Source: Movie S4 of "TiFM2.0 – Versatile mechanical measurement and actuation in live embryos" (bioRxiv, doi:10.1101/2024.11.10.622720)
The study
The authors build a tissue force microscope, in which a soft cantilever probe on a motorised holder is inserted vertically into a living embryo to apply or measure forces while the tissue is imaged from below. They try it on several chicken and zebrafish embryonic tissues.

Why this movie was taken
It is part of tests of how the posterior body axis responds to mediolateral (sideways) pushing. A probe about 50 µm wide, anchored at the notochord of a cultured chicken embryo (about stage HH11), is driven in voltage steps to 40 V, held, then retrieved. Left panel: "1 minute push"; right panel: "1 hour push". The caption says both pushes were on the same embryo. Greyscale wide-field images; no fluorescent marker is mentioned. Clocks are hh:mm:ss and differ between panels (left ends at 00:03:59, right at 01:09:00). Images are 1 s apart during pushing and after retrieval, 1 min apart during the long hold. Scale bars 200 µm. Anterior-posterior orientation is not stated.

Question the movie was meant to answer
How does the body axis respond to a sideways push, and does the holding time matter once the probe is removed?

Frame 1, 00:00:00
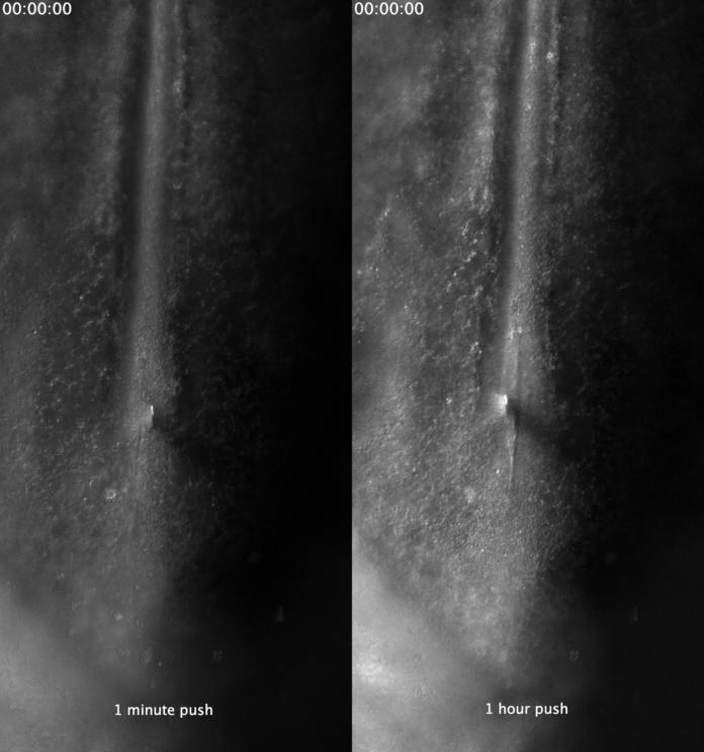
The posterior body axis of this chicken embryo is a soft composite that is still being built. A midline cord of neural tissue and underlying notochord is flanked by presomitic mesoderm, loose mesenchyme that will segment into somites. In other work on chick embryos, progenitors at the tail end feed these tissues while cell rearrangement and mesodermal pressure help elongate and align the axis. Here the cord is narrow and sharply bounded at one end, then widens and merges into a granular cell mass, so that broad end is probably posterior. Grainy mesenchyme is visible on one flank, while uneven lighting hides much of the other.

The probe is anchored in the midline near this transition, at the bright spot with its shadow. Pushing it sideways will load the notochord, its neighbours and the matrix joining them. Elastic tissue should spring back on release, whereas cell rearrangement or matrix remodelling during a long hold could make the bend permanent.

In both panels the axis is nearly straight, with no local bend at the probe, so this looks like the baseline. Before the 1 hour push, a thin bright line runs along the midline beside the probe, possibly a crease or small split from insertion.

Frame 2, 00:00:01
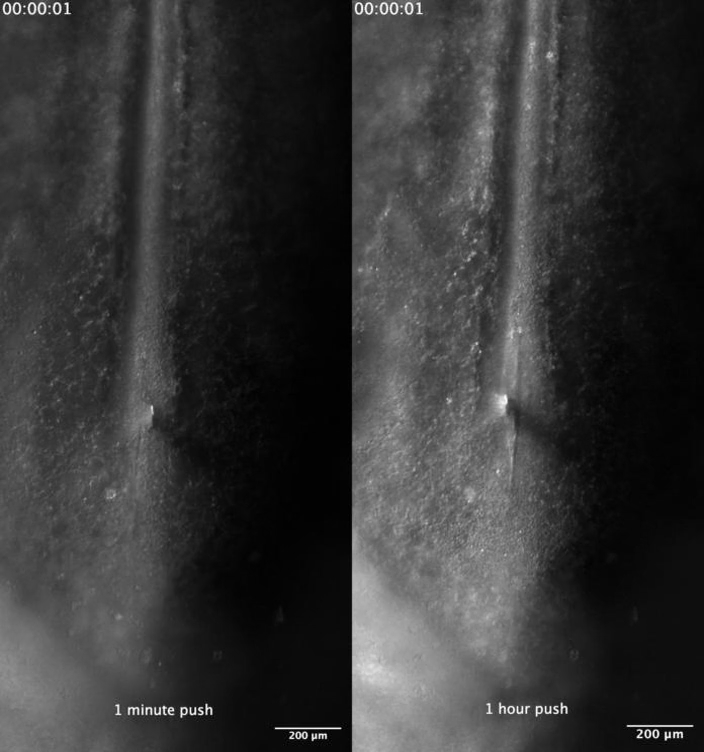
The body axis has not visibly responded in this second. In both panels the cord, the flanking mesenchyme and the tissue around the probe keep their positions, and the thin midline line beside the probe in the 1 hour panel neither opens nor lengthens. Either the probe has not yet moved, or the first voltage step displaces the tissue too little to resolve.

Stillness is what unloaded tissue should show on this timescale. In other work, chick presomitic cells move at roughly a micrometre per minute or less, so their own rearrangement would be invisible within a second. Any sudden sideways shift in the next frames should therefore be passive deformation imposed by the probe, while cell movement and matrix remodelling could matter only over the long hold. The cord just anterior to the probe (taking the broad end as posterior) is about 100 µm wide, so a 50 µm probe should load a substantial part of its width.

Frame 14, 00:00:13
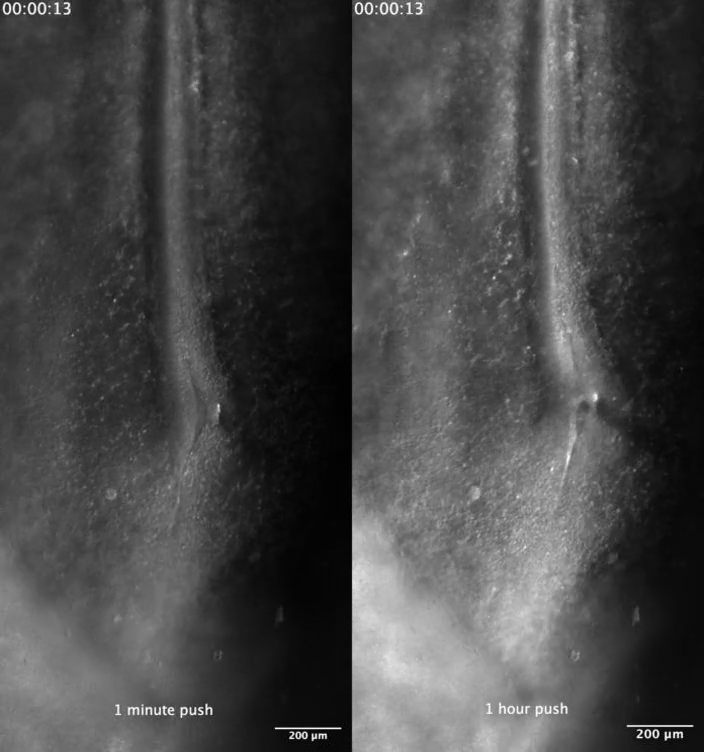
The axis is now bending under the probe, behaving as a coherent, flexible rod tied to its neighbours. In steps separated by pauses, the probe has travelled roughly 200 µm in the 1 minute panel and 280 µm in the 1 hour panel, which is one step ahead. The cord curves smoothly over several hundred micrometres and still shifts about 50 µm at the anterior edge of view. Flanking mesenchyme and the posterior cell mass are dragged along, so adhesion and matrix probably spread the load. Such rapid, stepwise movement fits passive deformation rather than cell migration.

Strain is concentrated at the probe. A slit-like crease opens behind it in the 1 minute panel, and in the 1 hour panel the existing line now trails the probe with a dark gap between them. This suggests local shear, or matrix or cell contacts giving way. The line present before the 1 hour push may thus be a remnant of an earlier push, though the order is not stated.

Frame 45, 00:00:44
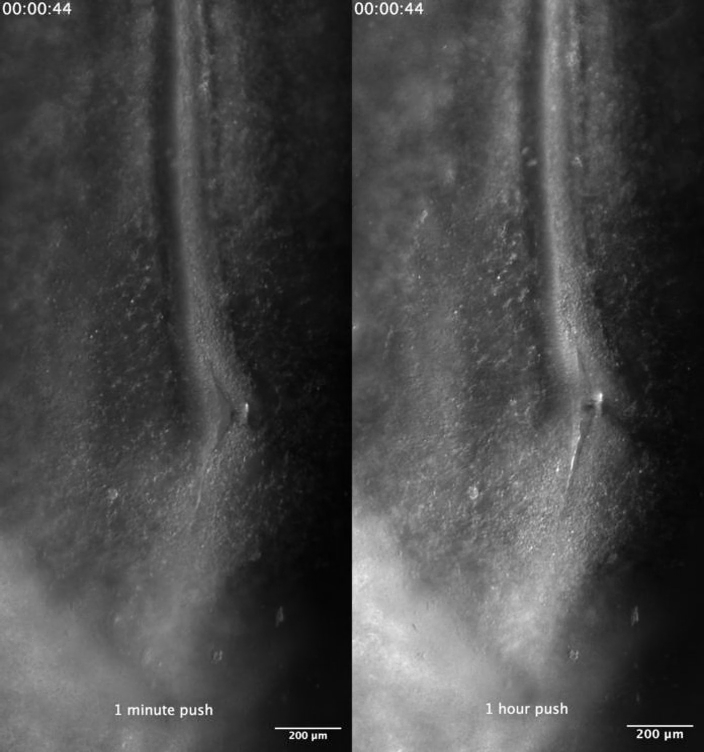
The axis has taken its last loading step and now sits close to mechanical balance. In the 1 minute panel, the probe drags the cord about 80 µm further within the first 5 s, bringing its total travel to roughly 280 µm, similar to the 1 hour panel. The bend sharpens at the probe, and the anterior cord also shifts by about 25 µm, so the axis still carries load along its length.

For the next 25 s or so, the probe hardly advances. Because the cantilever is compliant, a freely flowing tissue would let it creep forward, so elastic resistance from the cord and its attachments probably balances most of the force. In the 1 hour panel, the probe advances only about 10 µm and the trailing midline line follows slightly, perhaps slow viscoelastic creep.

The slit in the 1 minute panel has widened into a wedge behind the probe, then stabilised. Cells or matrix there probably separated during the step, so some local damage may outlast any elastic recoil.

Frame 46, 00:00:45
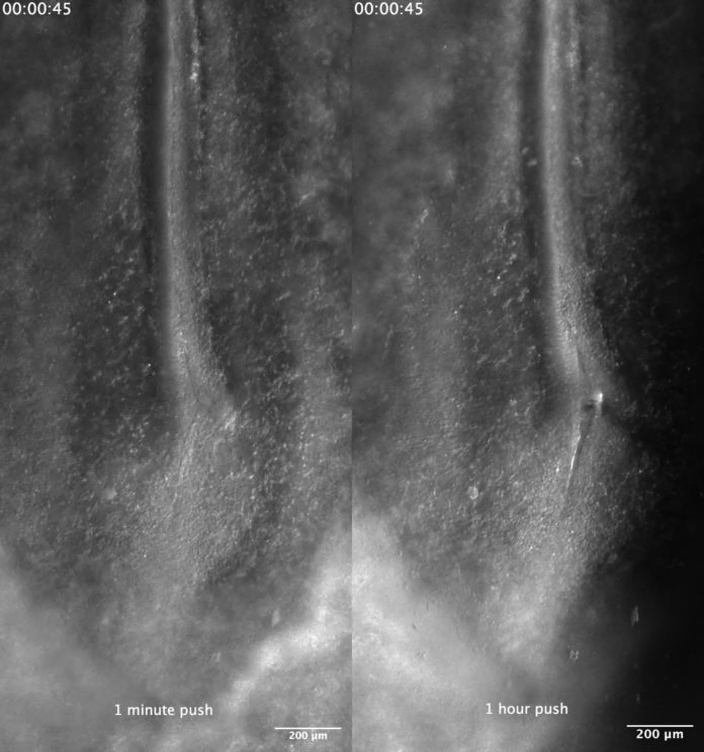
The axis in the 1 minute panel has been unloaded, and part of its bend has already recoiled. The probe and its shadow are gone. The cord has swung back toward its original line by roughly 70 µm just anterior to the probe site and about 25 µm at the anterior edge of view. This return along the whole cord points to elastic energy stored in the cord and its attachments. Recovery is incomplete: a bend and a rough, displaced bump remain where the probe sat, so viscous resistance or local yielding probably holds the rest. Retrieval may have paused imaging, so the 1 s clock step cannot give a recoil rate.

The wedge has largely closed to faint lines, so load was holding it open; its faces are back together, but this does not show that they have healed. Grainy mesenchyme is now visible on the far flank, which the probe assembly probably shaded earlier. The 1 hour axis remains loaded and unchanged.

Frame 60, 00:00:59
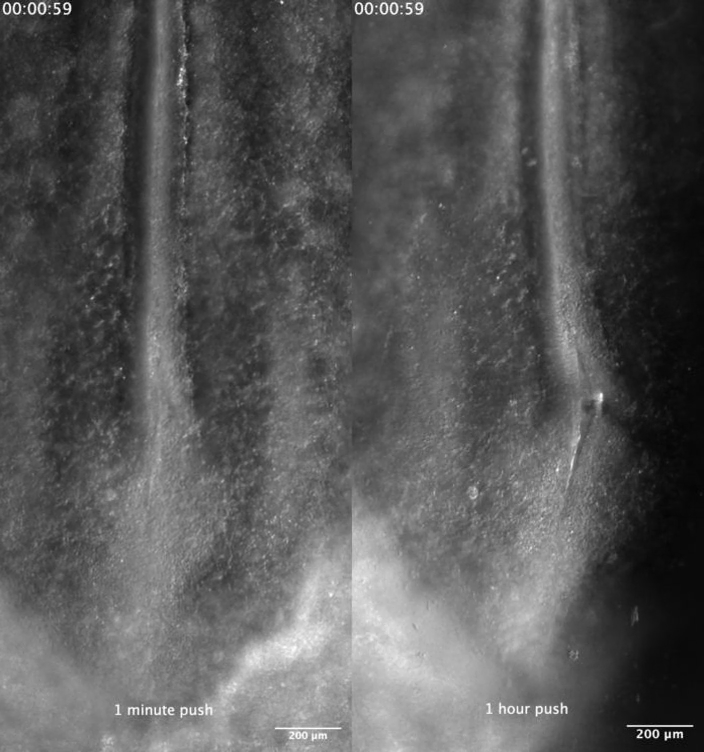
The axis in the 1 minute panel keeps straightening with no probe acting on it, so much of the bend left at retrieval was delayed recovery rather than permanent yielding. Near the probe site, the displaced bump returns by roughly 100 µm, about half of it in the first 2 s, and then slows markedly. The anterior cord moves back about 45 µm; added to the earlier recoil, this nearly cancels its shift under load. Such decelerating return suggests stored elastic stress working against viscous drag from cells, matrix and fluid; it is too fast for cell migration.

The flanking mesenchyme moves back with the cord, so their coupling largely survived. The cord is now almost straight, with a small lateral bump. Its former slit persists as a faint midline line, so local damage may remain. It resembles the line present before the 1 hour push, supporting but not proving that the short push came first.

The 1 hour axis holds its bend without visible creep.

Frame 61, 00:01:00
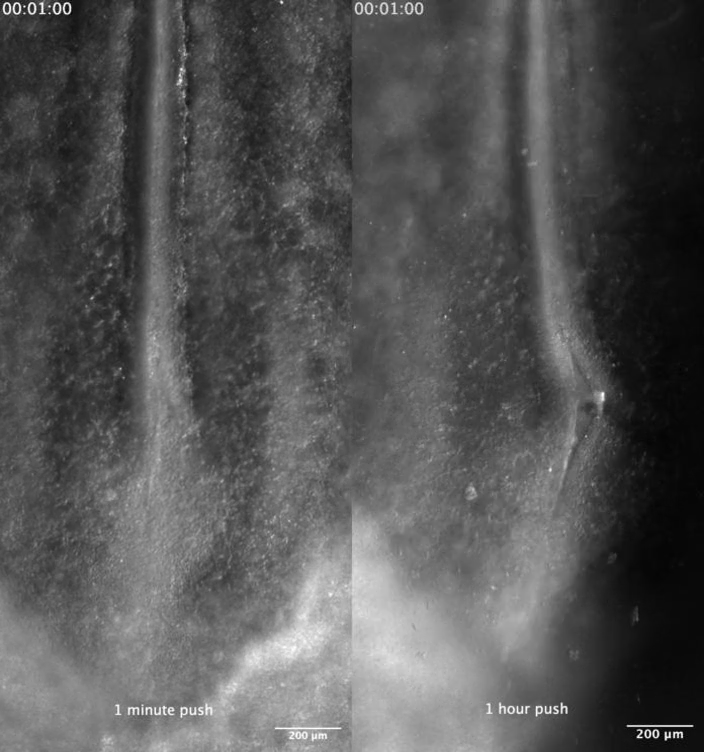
The embryo in the 1 hour panel shifts as a whole sheet around its probe, rather than the axis alone giving way. The anterior cord moves about 40 µm back toward its unloaded line, and both flanks and the posterior mass move 20-40 µm the same way. Cord just anterior to the probe follows by only about 15 µm, and the probe itself advances by 5 µm or so. The bend therefore becomes sharper and more local, as expected when tissue is drawn back around a held point.

The wedge behind the probe looks wider and clearer, and the fine line that already ran anteriorly from it now stands out. Tissue pulled back from the probe would open it further, so more cell contacts or matrix may be giving way along the midline.

Everything moves in a single frame, and the anterior tissue loses focus at the same moment, where imaging switches to 1 min intervals. An unrecorded pause, with a slide or height change of the culture, is therefore more likely than sudden yielding of the axis, and no rate can be read. Cell rearrangement cannot be inferred yet.

The 1 minute axis is unchanged, consistent with nearly finished recoil.

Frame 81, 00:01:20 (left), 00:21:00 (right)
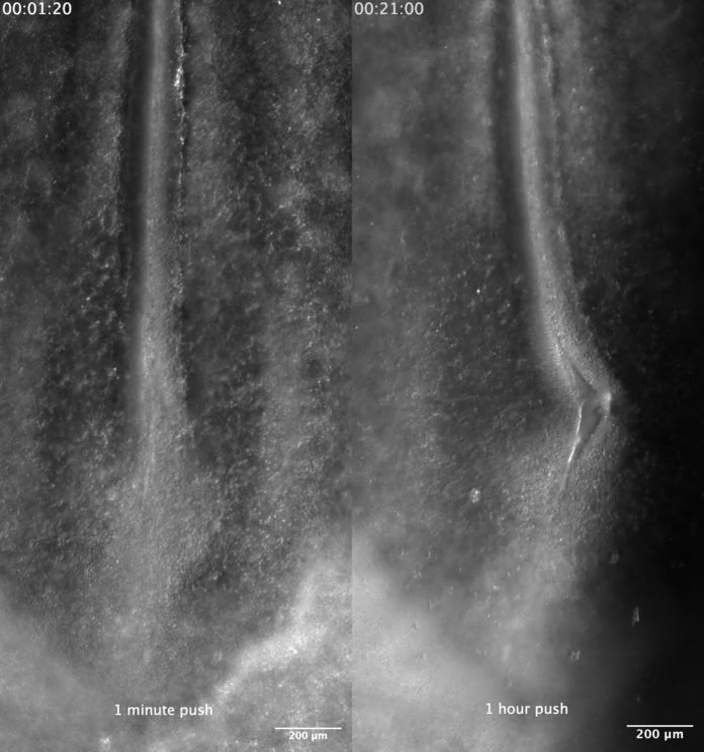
The axis in the 1 hour panel is carried back and forth with the rest of the embryo while the probe creeps steadily forward. Over the first 5 min of the interval the anterior cord moves about 55 µm farther back toward its unloaded line, and the far flank follows by about 50 µm. Between roughly 00:06 and 00:21 the movement partly reverses: the anterior cord regains about 15 µm and cord nearer the probe about 25 µm, while the kink region and posterior mass return almost to where they began. Flank and cord reverse together, so this is mostly a shift or height change of the tissue sheet, not stress relaxation in the cord.

What remains is a sharper kink, because the anterior cord ends about 40 µm farther back while the probe has gained about 20 µm. Steady creep at about 1 µm/min fits matrix and contacts slipping around the probe. It also overlaps typical presomitic cell speeds, so cell rearrangement could contribute, but single cells cannot be followed.

The wedge stays open, with clearer edges as focus improves, but does not lengthen, so intact tissue at its ends probably arrests the split.

In the 1 minute panel, the cord and the remaining bump drift back another 10-20 µm in 20 s, so recoil was not quite finished and has a slow viscous tail.

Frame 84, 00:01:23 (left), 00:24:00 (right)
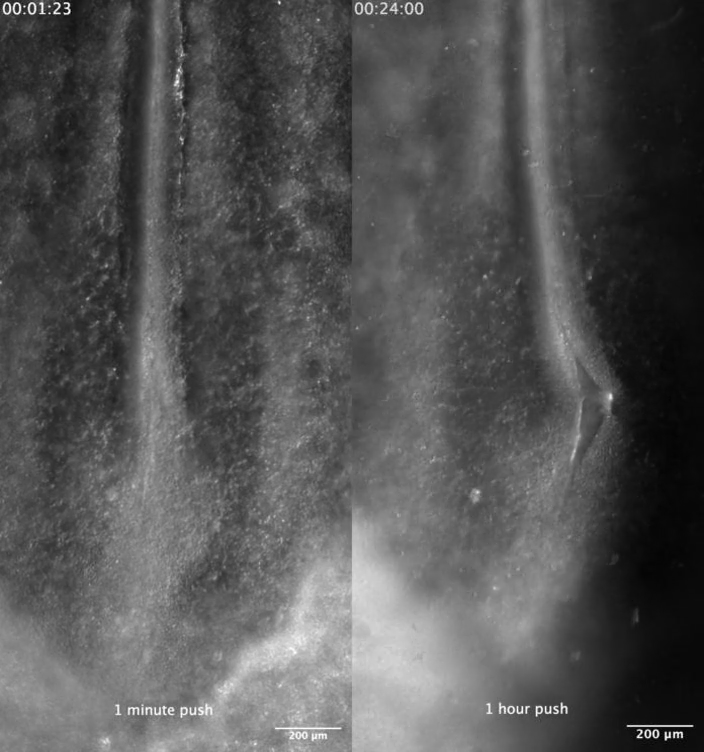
The whole embryo in the 1 hour panel jumps in the push direction around an almost stationary probe, then starts to slide back. Within the first minute the anterior cord moves roughly 60 µm that way and the posterior mass 35-50 µm, which returns most of the tissue to within about 20 µm of where it lay at 59 s, before the first whole-sheet shift. The anterior tissue also regains the focus it had then. Over the next two minutes the anterior cord gives back about half of the jump and shifts some 35 µm anteriorly, and focus softens again. Flank and cord follow the same path.

Gradual cell rearrangement would not undo 20 min of displacement in a single interval. Most of the earlier anterior return was therefore reversible movement of the sheet, probably a slide or a height change in culture, and only the probe's slow forward creep is left as a candidate for yielding. The probe moves less than 10 µm here, so the bend ends up slightly shallower.

The wedge stays open without clear lengthening, so the local split remains contained. The 1 minute axis is unchanged over 3 s.

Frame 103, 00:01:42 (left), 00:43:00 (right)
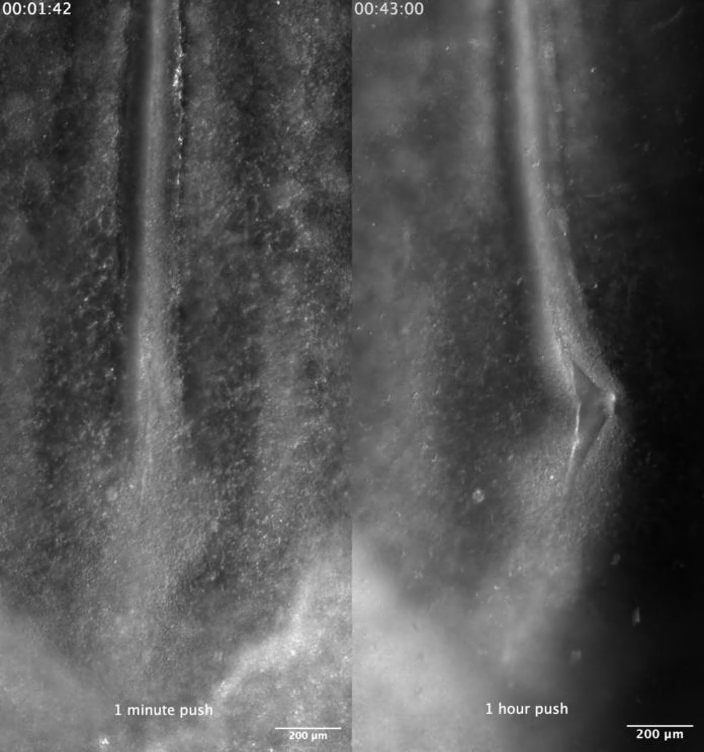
The axis in the 1 hour panel repeats the excursion seen early in the hold, then largely settles. The anterior cord moves about 50 µm against the push direction in the first 6 min and regains about 20-25 µm over the next 13 min; the far flank and the posterior mass move the same way, with smaller amplitudes near the probe. The same out-and-back path after each jump points to reversible movement of the tissue sheet in culture rather than remodelling of the cord.

Meanwhile the probe gains less than 10 µm in 19 min, slower than its creep over the first 20 min. Cord, attachments and cantilever are thus closer to balance, though a steady probe cannot show whether stress is still relaxing inside the tissue. The wedge widens by roughly 20 µm but hardly lengthens, so the split remains contained.

A grainy tissue band becomes clearer along the pushed side of the cord, perhaps mesenchyme compacted or folded there, though a focus change could also reveal it.

The 1 minute axis drifts back only about 5-10 µm in 19 s, so its recoil is nearly over.

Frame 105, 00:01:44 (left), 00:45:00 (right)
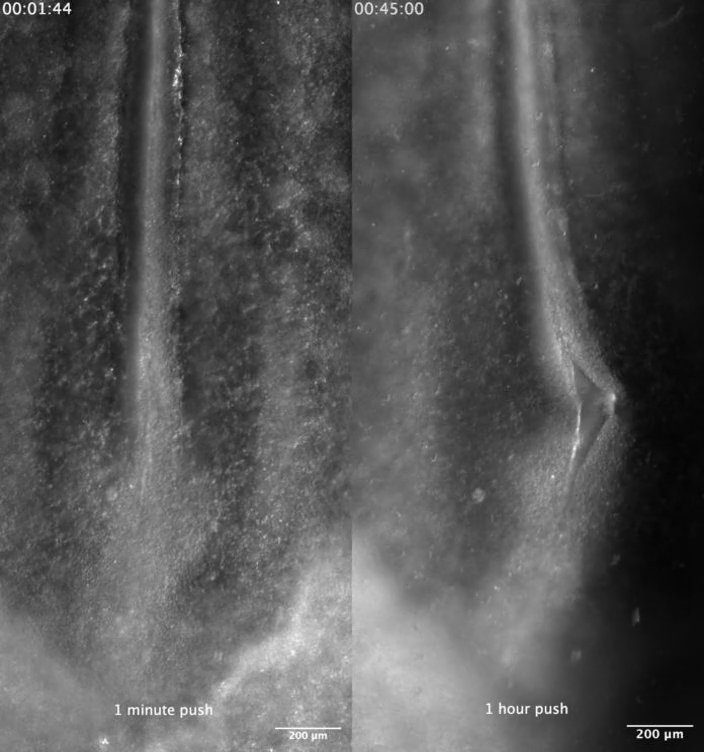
The loaded axis in the 1 hour panel holds its shape for these two minutes. The probe, the kink, the wedge behind it and the flanking mesenchyme all stay in place to within about 3 µm, apart from a brief dimming at 00:44 in which no tissue moves.

This stillness supports the near balance between cantilever and tissue described earlier. It does not rule out remodelling: at roughly 1 µm/min, presomitic cells would move only a couple of micrometres, about one pixel here, and cells could exchange contacts or matrix could relax without changing the outline. The recoil after retrieval will be the better test, because stress lost during the hold should leave less spring-back than after the short push.

The 1 minute axis is also unchanged over 2 s, with its small residual bump and faint midline line still present.

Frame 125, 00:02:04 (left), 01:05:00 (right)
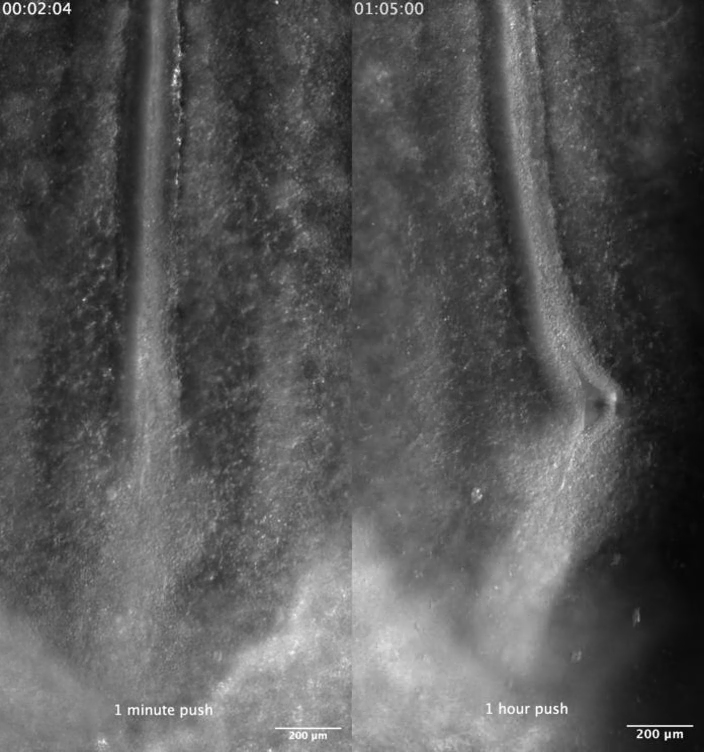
The tissue in the 1 hour panel closes in around a probe that still loads it and has not moved. The wedge behind the probe closes progressively from its posterior end, mostly after about 00:52, going from 300-400 µm long to roughly 200 µm and leaving a faint crease where its faces have met. Its back face moves about 10 µm toward the probe.

The posterior cell mass moves too, sliding some 40-50 µm anteriorly toward the probe and pressing into the angle of the kink. Meanwhile the anterior cord drifts about 40 µm against the push direction, increasingly fast, and shifts anteriorly by a similar amount, so the kink sharpens. The wedge is thus probably being pushed shut at least in part by the mass behind it. Renewed adhesion, or actomyosin contraction as in other embryonic wounds, could also zip the faces together, but nothing here reports either. The anterior tissue comes steadily into focus over the same minutes, so a change in tissue height may drive both the sliding and the closure.

In the 1 minute panel the wedge closed only when load was removed, whereas here it closes under load, so local tension has probably relaxed. Whether the closed crease has healed remains unknown.

The 1 minute axis creeps back only about 5 µm in 20 s.

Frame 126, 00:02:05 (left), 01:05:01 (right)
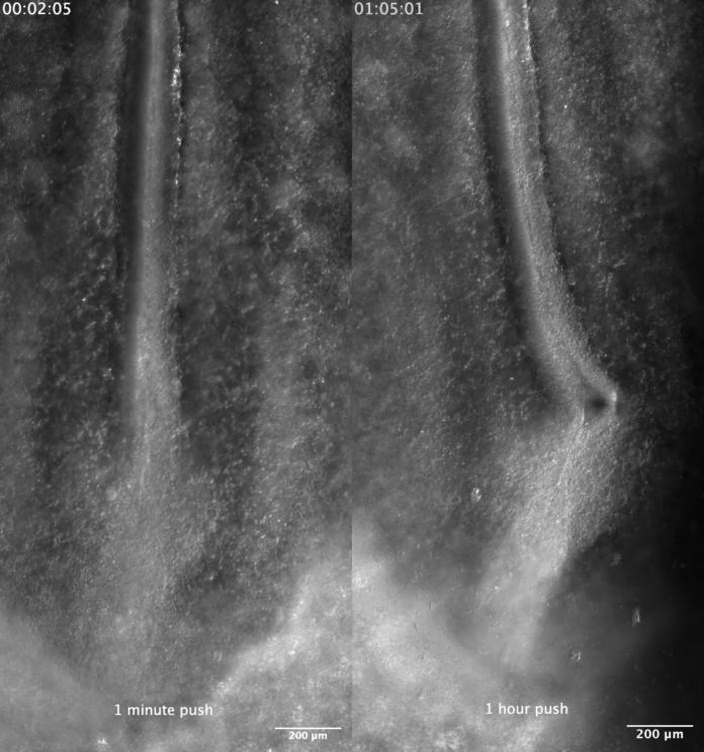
The axis in the 1 hour panel keeps its sharp kink while the split behind the probe closes further. The open gap shortens from nearly 200 µm to about 110 µm, now from both ends, leaving a thin crease posteriorly. In the same step the posterior mass jumps about 20 µm farther anteriorly toward the probe and the anterior cord shifts 10-15 µm against the push direction, while the tip of the kink stays put.

This is not clearly a response to release. Imaging returns here to 1 s intervals, as used after retrieval, but the bright tip remains and the far flank is still shaded, so the probe is probably still in place. If it had already been withdrawn, the lack of immediate spring-back would be striking beside the roughly 70 µm recoil after the short push.

Zipping by adhesion or contraction could not close this much gap in one second. An unrecorded pause, or a change in tissue height that presses the faces together, is more likely; the advance of the posterior mass and the sharper focus both fit this.

The 1 minute axis is unchanged.

